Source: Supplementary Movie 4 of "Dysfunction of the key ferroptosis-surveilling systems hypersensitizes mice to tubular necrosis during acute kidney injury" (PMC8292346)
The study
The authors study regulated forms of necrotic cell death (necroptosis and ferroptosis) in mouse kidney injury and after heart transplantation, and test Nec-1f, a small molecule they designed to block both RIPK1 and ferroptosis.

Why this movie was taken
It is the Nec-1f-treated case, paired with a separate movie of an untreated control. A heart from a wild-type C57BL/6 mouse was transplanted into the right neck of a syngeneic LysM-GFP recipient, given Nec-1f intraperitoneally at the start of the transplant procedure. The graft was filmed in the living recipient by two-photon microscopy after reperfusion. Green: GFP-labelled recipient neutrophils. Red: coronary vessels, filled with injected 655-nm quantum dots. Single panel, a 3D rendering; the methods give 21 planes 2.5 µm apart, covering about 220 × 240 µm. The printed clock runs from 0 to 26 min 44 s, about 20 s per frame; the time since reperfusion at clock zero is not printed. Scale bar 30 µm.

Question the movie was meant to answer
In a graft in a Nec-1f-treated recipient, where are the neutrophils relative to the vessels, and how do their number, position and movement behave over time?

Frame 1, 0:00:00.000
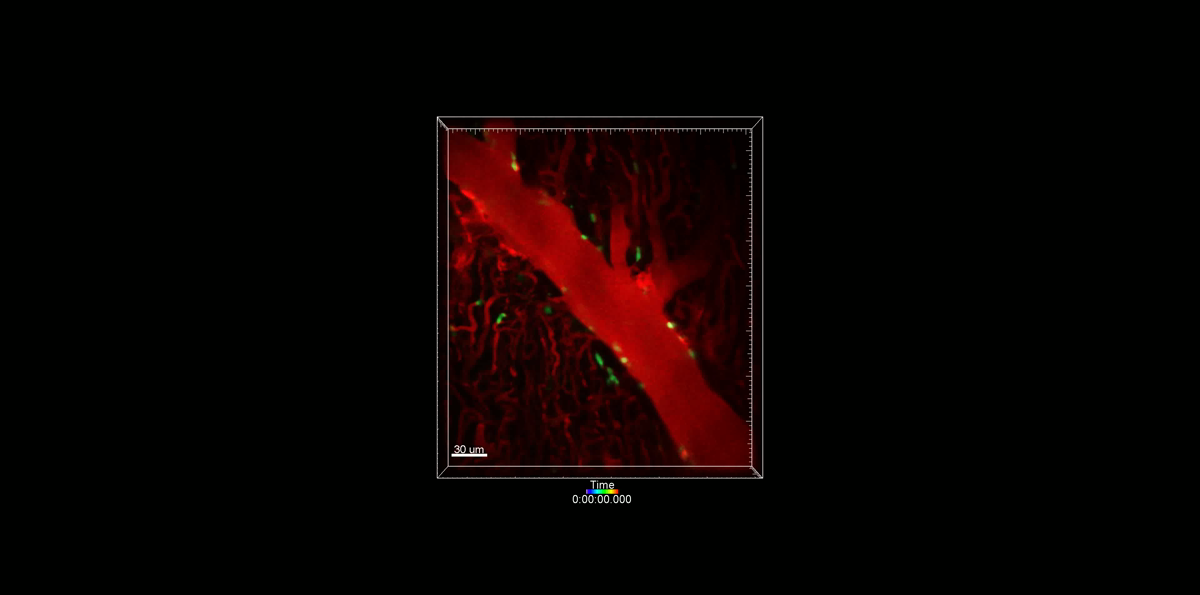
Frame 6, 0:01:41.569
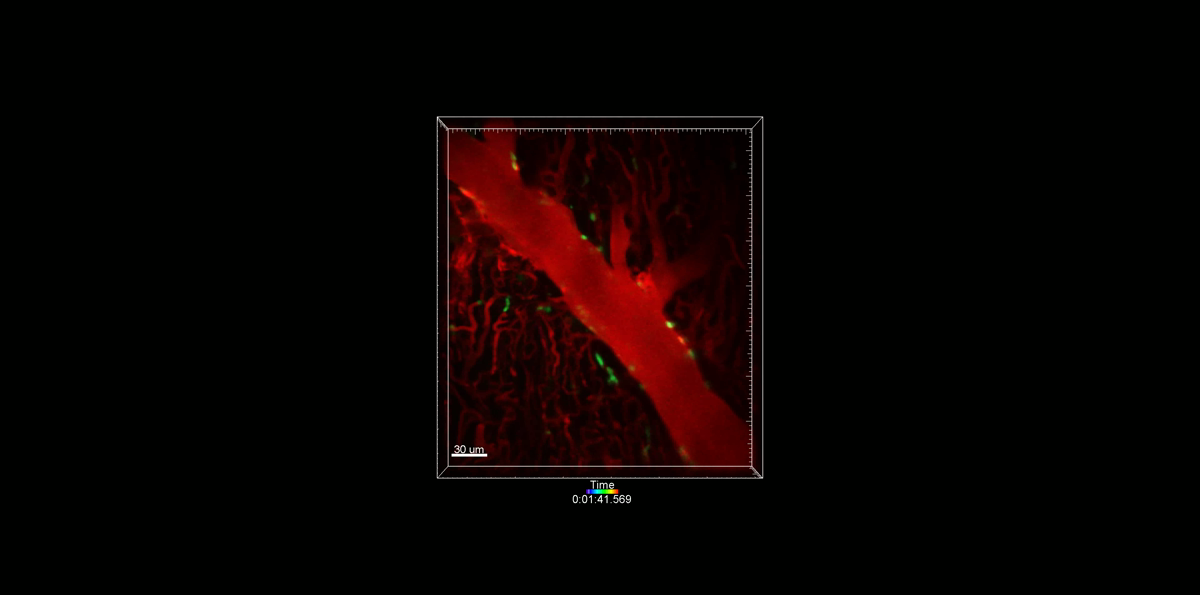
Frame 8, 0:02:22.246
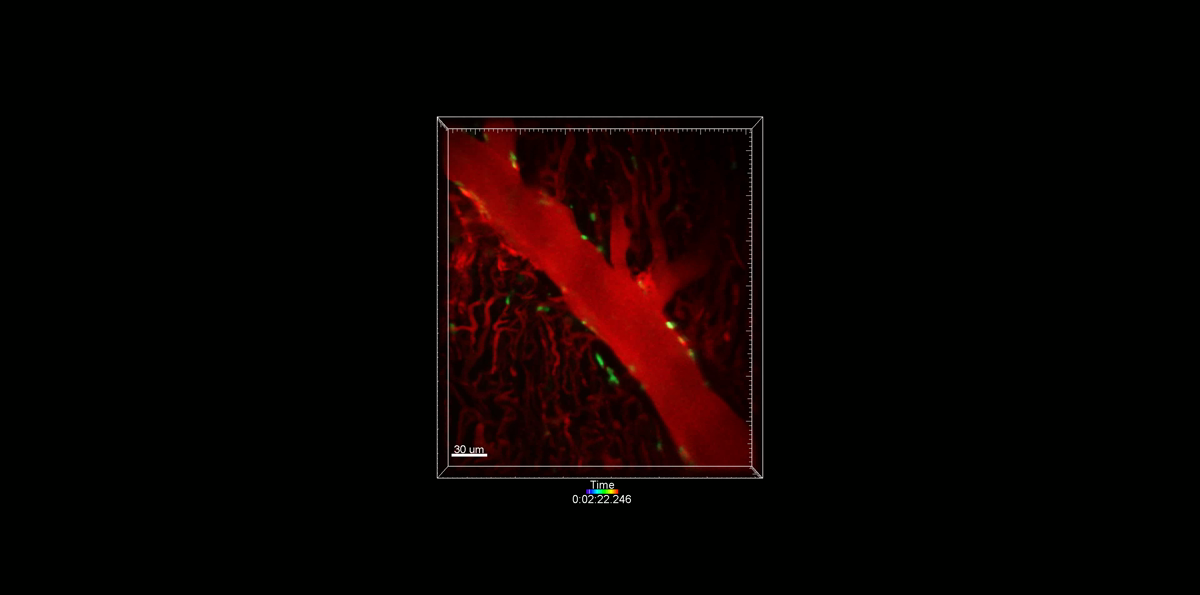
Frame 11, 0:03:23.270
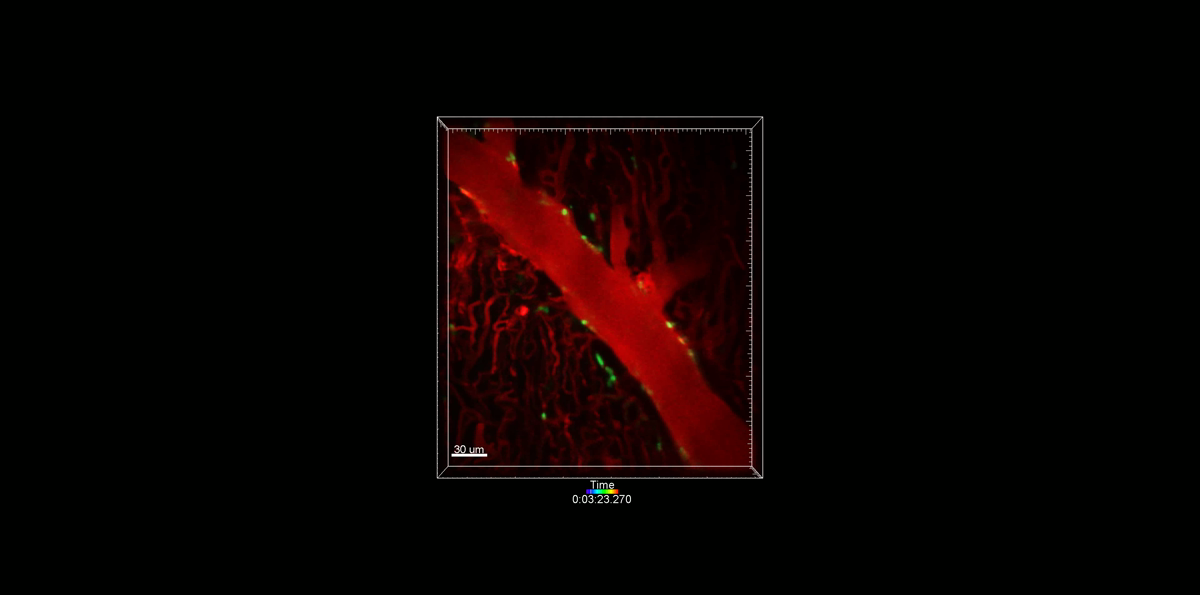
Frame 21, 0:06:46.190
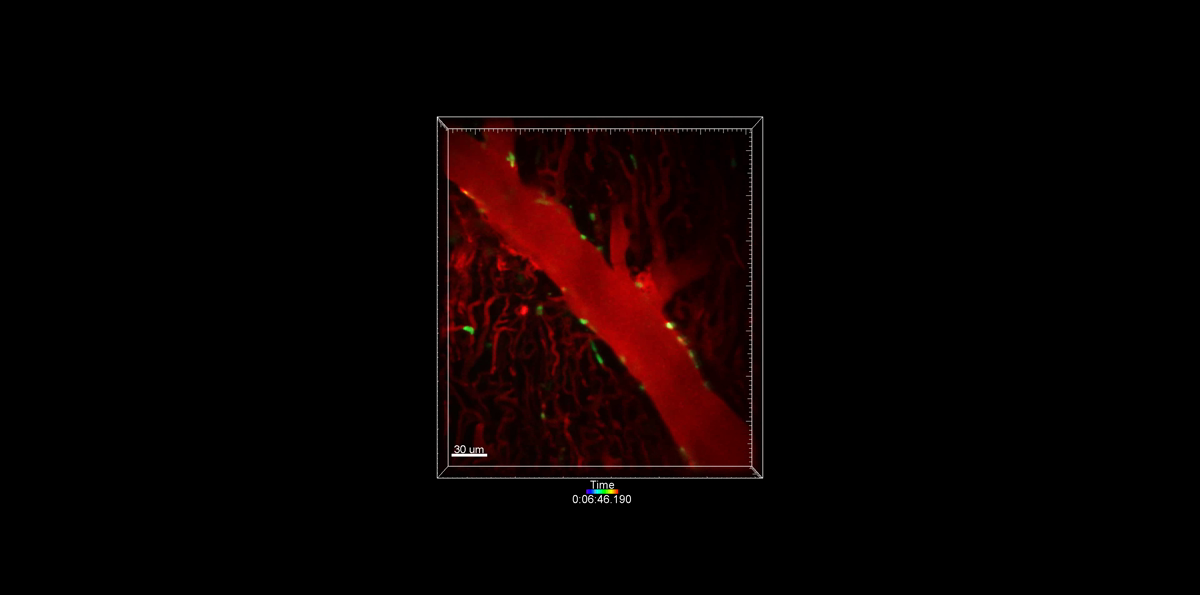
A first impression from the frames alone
A small neutrophil group builds in steps on a pre-existing dye-bright patch. Seen: the patch is dye-bright with little LysM-GFP in frame 1. Signal rises from about frame 40, grows to two lobes by about frames 55-61, compacts by frame 71, then enlarges again by frame 80. It is the only lasting multi-cell group in the field. Known: neutrophils bind platelet deposits and damaged endothelium, and branch mouths have disturbed flow. Inference: a local deposit or injury seeds stepwise recruitment, so a focal sticky niche can persist even when overall recruitment is sparse under Nec-1f. The cause is not shown.

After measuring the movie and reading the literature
Neutrophils gather on a pre-existing vein-wall patch
In one field of one Nec-1f-treated mouse heart graft, a few neutrophils gradually heaped up over 27 minutes on a single branch-point spot that already held bright vascular dye; whether the spot caused this was not tested.

What is missing comes first. Nothing here labels platelets, fibrin or endothelium, there are no z-planes, and there is one patch in one Nec-1f field. The one test of cause that could be run was null.

What is seen: a small structure at the branch mouth of the large coronary vessel is already bright with quantum dots when filming starts, about 1.4 times the lumen, with small dark round holes. Neutrophils then collect on it. The first arrives at frame 4-5, not 40. At frames 47-56 small GFP bodies appear beside it and join; area goes from 32 to 81 µm², then stays flat to frame 69. Drift is under half a pixel, brightness is steady in that interval, and the patch's share of all green signal triples from 2.3% to 6.8%. This step is local and real.

The later rise, to 111 and then 172 µm², is less certain. Cells touch the patch, but the picture brightens at frames 71 and 79-80, green rises across the field, and a neighbouring wall cell also grows about 1.3-fold. The patch's share goes only from 7.6% to 9.9%.

Of 19 lasting GFP objects, the patch is the largest and the only one clearly above one cell's footprint, but all 19 brighten and a chain of separate cells lasts on the right wall. It is best read as the largest heap in a general build-up.

Does the dye mark a sticky site? Along 219 wall tiles early dye did not predict neutrophil gain (rho 0.03), and 7 of the 10 strongest gains outside the patch were at sites not especially bright. In favour, once seven tiles of plain side-branch lumen are set aside, the other 5 of the 12 reddest tiles all gained in roughly the top quarter; that split is post hoc and some already held neutrophils. In the one control movie, vein walls carry mixed red and green masses that fill with neutrophils, but within vessels dye was again no predictor. The question stays open.

Fig. 5G prints this field with the group visible, uncommented. Congregation of neutrophils on large coronary vein walls is already described for this model, and platelet hot spots for muscle venules. What is left as new is one congregation on a previously dye-bright spot in a Nec-1f-treated recipient. Labelled platelets with z-planes in several treated and control grafts would decide whether the spot is a seed.

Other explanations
1) Part of field-wide build-up, largest heap by chance or branch geometry (about 0.5, compatible with true gathering). For: 19 of 19 persistent objects are brighter in frames 71-80 than in 1-10; non-patch green 884 to 2039 px. Against: patch share rises 1.0% to 9.9%, mostly by frame 56. 
2) Platelet/fibrin deposit or injured endothelium seeds it (about 0.25). For: dye-bright structure precedes cells; published platelet hot spots. Against: no marker; null dye tests; microthrombi mainly in capillaries rather than larger vessels in a native-heart study. 
3) Dye-laden GFP-negative phagocytes or endothelium (about 0.25). For: round holes. Not testable here. 
4) Focus change or cells at another depth (about 0.1 for the whole rise). For: left capillary sharpness falls about 10% (0.167 to 0.150), single rendering. Against: upper-right bed nearly stable (0.111 to 0.106), stable xy, discrete joining. 
5) Display gain or codec (under 0.05 for the whole rise, likely contributor to the second step). For: lumen red jumps at frames 71 and 79-80, neighbouring cell grows 1.3x. Against: frames 47-56 steady. Patch red falls 1.43 to 1.06 under GFP and 1.26 to 1.13 beside it; a checker pattern of codec origin makes this unreadable.

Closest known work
NEAREST: PMC6901937 (review, opened in passages): with the same heterotopic-heart and Q-dot method, most neutrophil recruitment is at the walls of larger coronary veins, with intraluminal crawling and congregation. Left as new: only that one such congregation was filmed on a spot already dye-bright, in a Nec-1f-treated recipient. 
PMC7010807 (review, passages): neutrophils exit coronary veins and form large clusters in myocardium in this model; different place. 
PMC4859536 (passages): platelets adhere first at venular 'hot spots', capture neutrophils, which exit in groups; labelled platelets, cremaster, small venules. 
PMC6803816 (passages): native heart ischaemia-reperfusion, mostly single neutrophils, some clusters and mixed platelet aggregates; microthrombi mainly in capillaries. 
PMC13186908 (passages): platelets, neutrophils and fibrin in injured coronary microvessels. 
Earlier papers of the group, tried as recalled ids PMC6546457, PMC4985028, PMC3386827, are not in the open collection; not read.

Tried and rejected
Early dye against later GFP gain on the wall, Nec-1f movie: null in both early windows (rho 0.03 and 0.04; tiles without early green -0.06 and -0.03). Control: 0.22 over the whole field and 0.32 in low-green tiles, but within vessels -0.09 (shifted-map null sd 0.056) and -0.01 (p 0.32); rank-partial 0.20 lacks a spatial null. None of these tests had a positive control, and tiles mix plain lumen with wall, so they limit the link rather than disprove it. Frame-40 onset: rejected. Second step as a purely local event: not supported. Red loss at the patch as dye displacement: unreadable because of codec artefact.

